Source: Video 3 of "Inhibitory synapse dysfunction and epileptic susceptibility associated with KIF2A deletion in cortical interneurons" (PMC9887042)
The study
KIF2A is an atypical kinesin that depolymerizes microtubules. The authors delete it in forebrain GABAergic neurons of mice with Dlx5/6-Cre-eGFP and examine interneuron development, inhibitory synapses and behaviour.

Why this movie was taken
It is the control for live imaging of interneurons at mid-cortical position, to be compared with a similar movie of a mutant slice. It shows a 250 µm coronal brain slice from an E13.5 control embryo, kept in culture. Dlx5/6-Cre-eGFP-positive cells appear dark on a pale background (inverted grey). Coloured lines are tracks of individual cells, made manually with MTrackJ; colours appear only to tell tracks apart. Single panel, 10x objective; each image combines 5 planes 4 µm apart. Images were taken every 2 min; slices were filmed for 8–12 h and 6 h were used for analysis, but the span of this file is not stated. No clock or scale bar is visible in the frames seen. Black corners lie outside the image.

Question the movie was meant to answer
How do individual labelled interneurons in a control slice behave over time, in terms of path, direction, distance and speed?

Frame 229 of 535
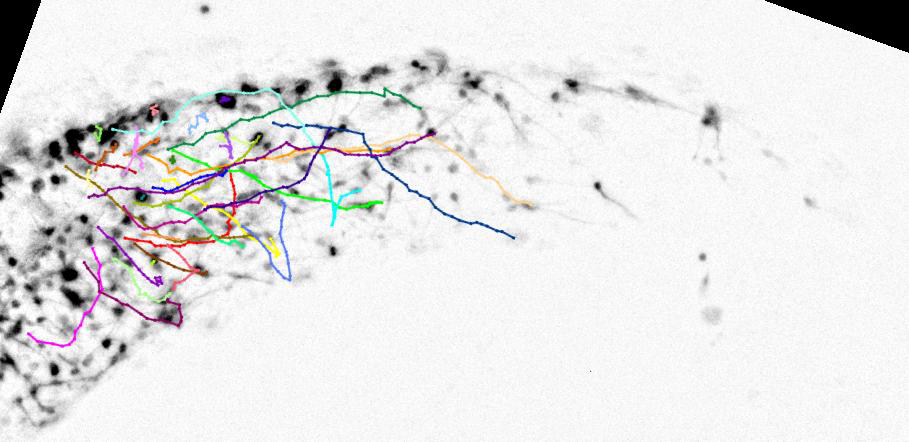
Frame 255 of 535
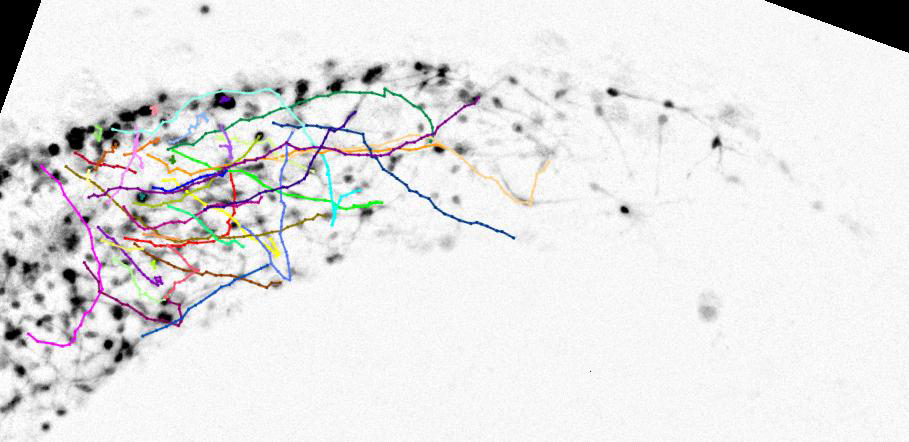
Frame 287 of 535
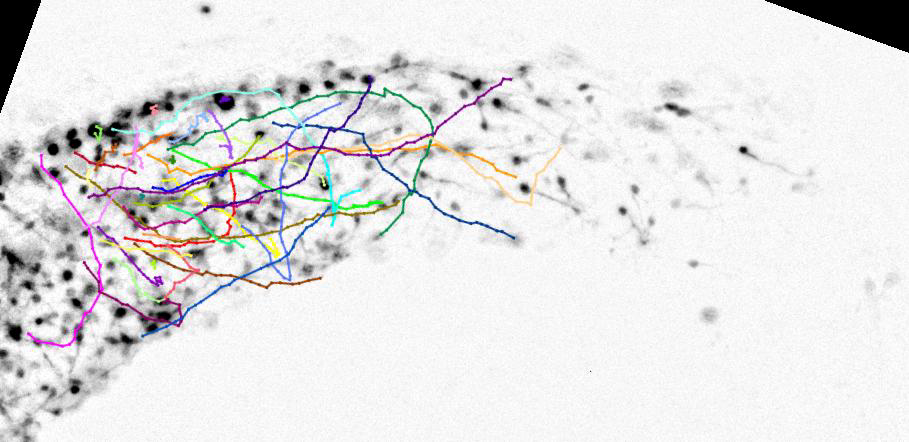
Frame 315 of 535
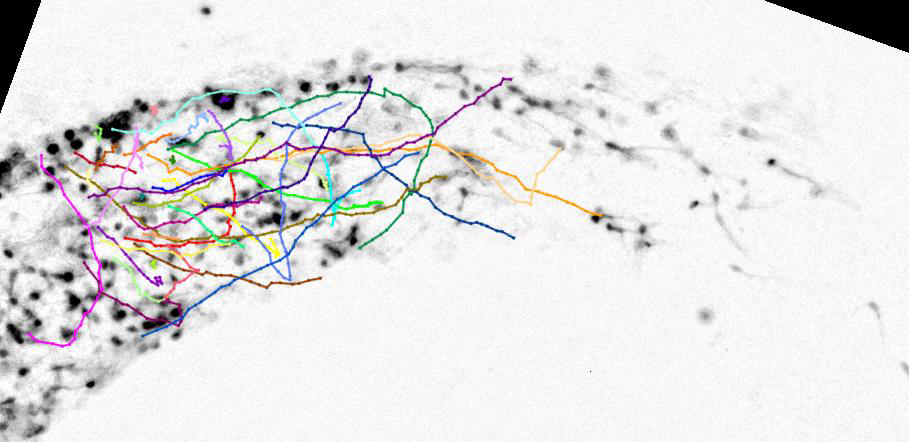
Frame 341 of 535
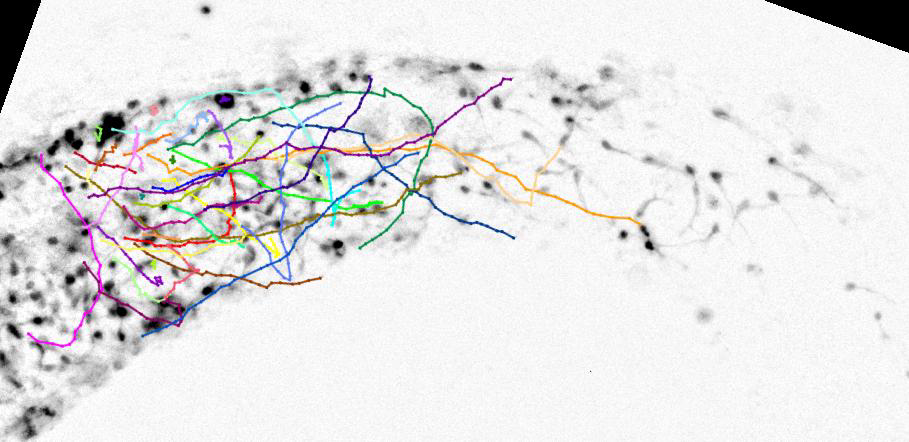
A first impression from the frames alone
Two interneurons reach the same pre-existing immobile body at different times, and both lose their compact form there. Seen: a faint round body sits almost alone in the unlabelled cortex from frame 1 and hardly moves. Around frames 214-259 the innermost front-runner heads to it, jumps, rounds up and fades beside it. Around 382-412 the tracked pioneer arrives at almost the same place, becomes a hazy, granular patch, and the patch then fades. The notes treat these as separate focus losses. Inference: the site could be a local trap or attractor, such as a phagocyte, a dying cell releasing signals, a vessel, or a dip in the slice where cells leave the imaged depth. Coincidence along a common route is possible with only two arrivals.

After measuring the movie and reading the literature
Two cells blur beside a spot; trap unproven
Two migrating nerve cells blur out beside the same small glowing body, but a third passes close by unchanged and a fourth blurs the same way well away from it, so cells slipping out of focus is a likelier reading than a trap, although no depth data exist to prove it.

What would settle this cannot be run: there are no separate z planes, transmitted light, death or phagocyte labels, and my automatic search for an event rate failed its positive control. Everything about cause is therefore inference.

What is seen: two of two named events are real. Two labelled interneurons end as compact objects beside the same small body, at about frames 234-262 and 397-427. Video 2 is the same slice without tracks, so the events could be measured clear of the orange line. The body is not immobile or constant. It spreads from a dot to a disc over 180 frames with little change in light, drifts about 34 µm by frame 361, then a dot leaves it, it sharpens, and both close on the pioneer.

In three of three measured cells, the peak falls much faster than the total light: the front-runner (light −24%), the pioneer (−12%) and a comparison cell 70-85 µm away with no body beside it (−15%). A cell spilling its contents should lose light as it loses form; one leaving the imaged depth spreads first. The images combine five planes 4 µm apart, so leaving the depth is easy. The site lies on the inner edge of the labelled band, where cells collect later.

Of three compact cells that I could see come close to the body before frame 478, two blurred and one passed at about 16 µm in projection and went on compact. That is too few to show a trap and too few to exclude one, and the passer-by may have been at another depth. A further cell nearby became speckled after the compact blob had gone.

Several measurements go the other way. All three cells later lost about half their light or more. The front-runner rounded up before fading. The body grew brighter around the first arrival, from 7.4k to about 12-13k, although the rise began before the two overlapped. Its sharpening at 382-386 came with a loss of light, so it was not only refocusing. A compact blob at the site vanished within one frame. Death near the edge thus stays a serious rival.

The nearest known result is contact killing by corpses in injured culture, 21 of 26 neurons (PMC3312890). The source paper neither mentions nor plots the event; Fig. 3C is cropped before the site and Figs S2-S3 are fixed tissue. In this one slice, the end of the pioneer's track lies on a blurring cell; I claim nothing wider.

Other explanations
(a) Cells round up, die or lyse near the edge or slice surface, the body having no role: ~22%. For: rounding, speckle, late light loss in 3 of 3 cells, abrupt loss of the blob at 478. Against: early light nearly kept while the image widens in 3 of 3. 
(b) The body is a corpse or phagocyte that kills, traps or engulfs arrivals: ~9%. For: 2 of 3 close cells lost form; body brighter after the first (7.4k at 196 to ~12-13k at 286-331); blobs join the pioneer at 388-394. Against: the rise began before overlap (9.4k at 211, 11.5-12.8k at 222-226, possibly contaminated by the arriving process); two-object fits trade flux at 252-260; 1 of 3 close cells passed unchanged; the comparison cell blurred without the body. 
(c) A vessel, or a local dip or scattering structure in the slice, guiding cells down or blurring them: ~7%. For: at least four blurring cells within about 70 px. No transmitted light to test it. 
Chance coincidence of two arrivals on a common route is part of the best explanation; n=2 cannot show attraction.

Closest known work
PMC3312890 (passages opened), nearest: in scratch-injured cultures from mouse E14 cortical stem cells, migrating neurons touching free-floating corpses rounded up, blebbed and died; 21 of 26 contacted neurons died. Same: a migrating neuron meets a compact body and loses its form. Differs: culture rather than slice, death seen at high resolution. Left as new here: only the unproven possibility of the same in an embryonic slice, from two arrivals. 
PMC4553390 (abstract only): zebrafish microglia engulf laser-stressed neurons. 
PMC9642031 (passages opened): PCDH19 and interneuron migration, including Dlx5/6-Cre slices; no comparable event in passages seen. 
PMC8805770 (opened by keyword, only a reference passage returned).

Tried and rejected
Automatic sharp-to-broad search: 0 of 90 tracks near the site, 1 of 469 in the right part; it missed the visible cases, so it fails its positive control and gives no rate. 
Gaussian fit of the comparison cell rose to 19k at 420-422; the fixed aperture gives 18.0k then 15.2k, so the fit rise is not used; after ~430 neighbours enter that aperture. 
Search for compact objects near the body also returned process tips, fragments and the body itself; 'three close cells' is my reading after viewing frames, and a small object leaving the patch at 424-436 was left uncounted because its identity is unclear. 
Global focus step: none at 234, 373, 396, 403 or 478, but frame 381 has a large sharpness drop (−0.018, SD 0.006) as the body sharpens. 
Reversible speckle: a sharp cell is present from 495 where a speckled patch lay, but a second cell arrives from the left, so identity is unsure.

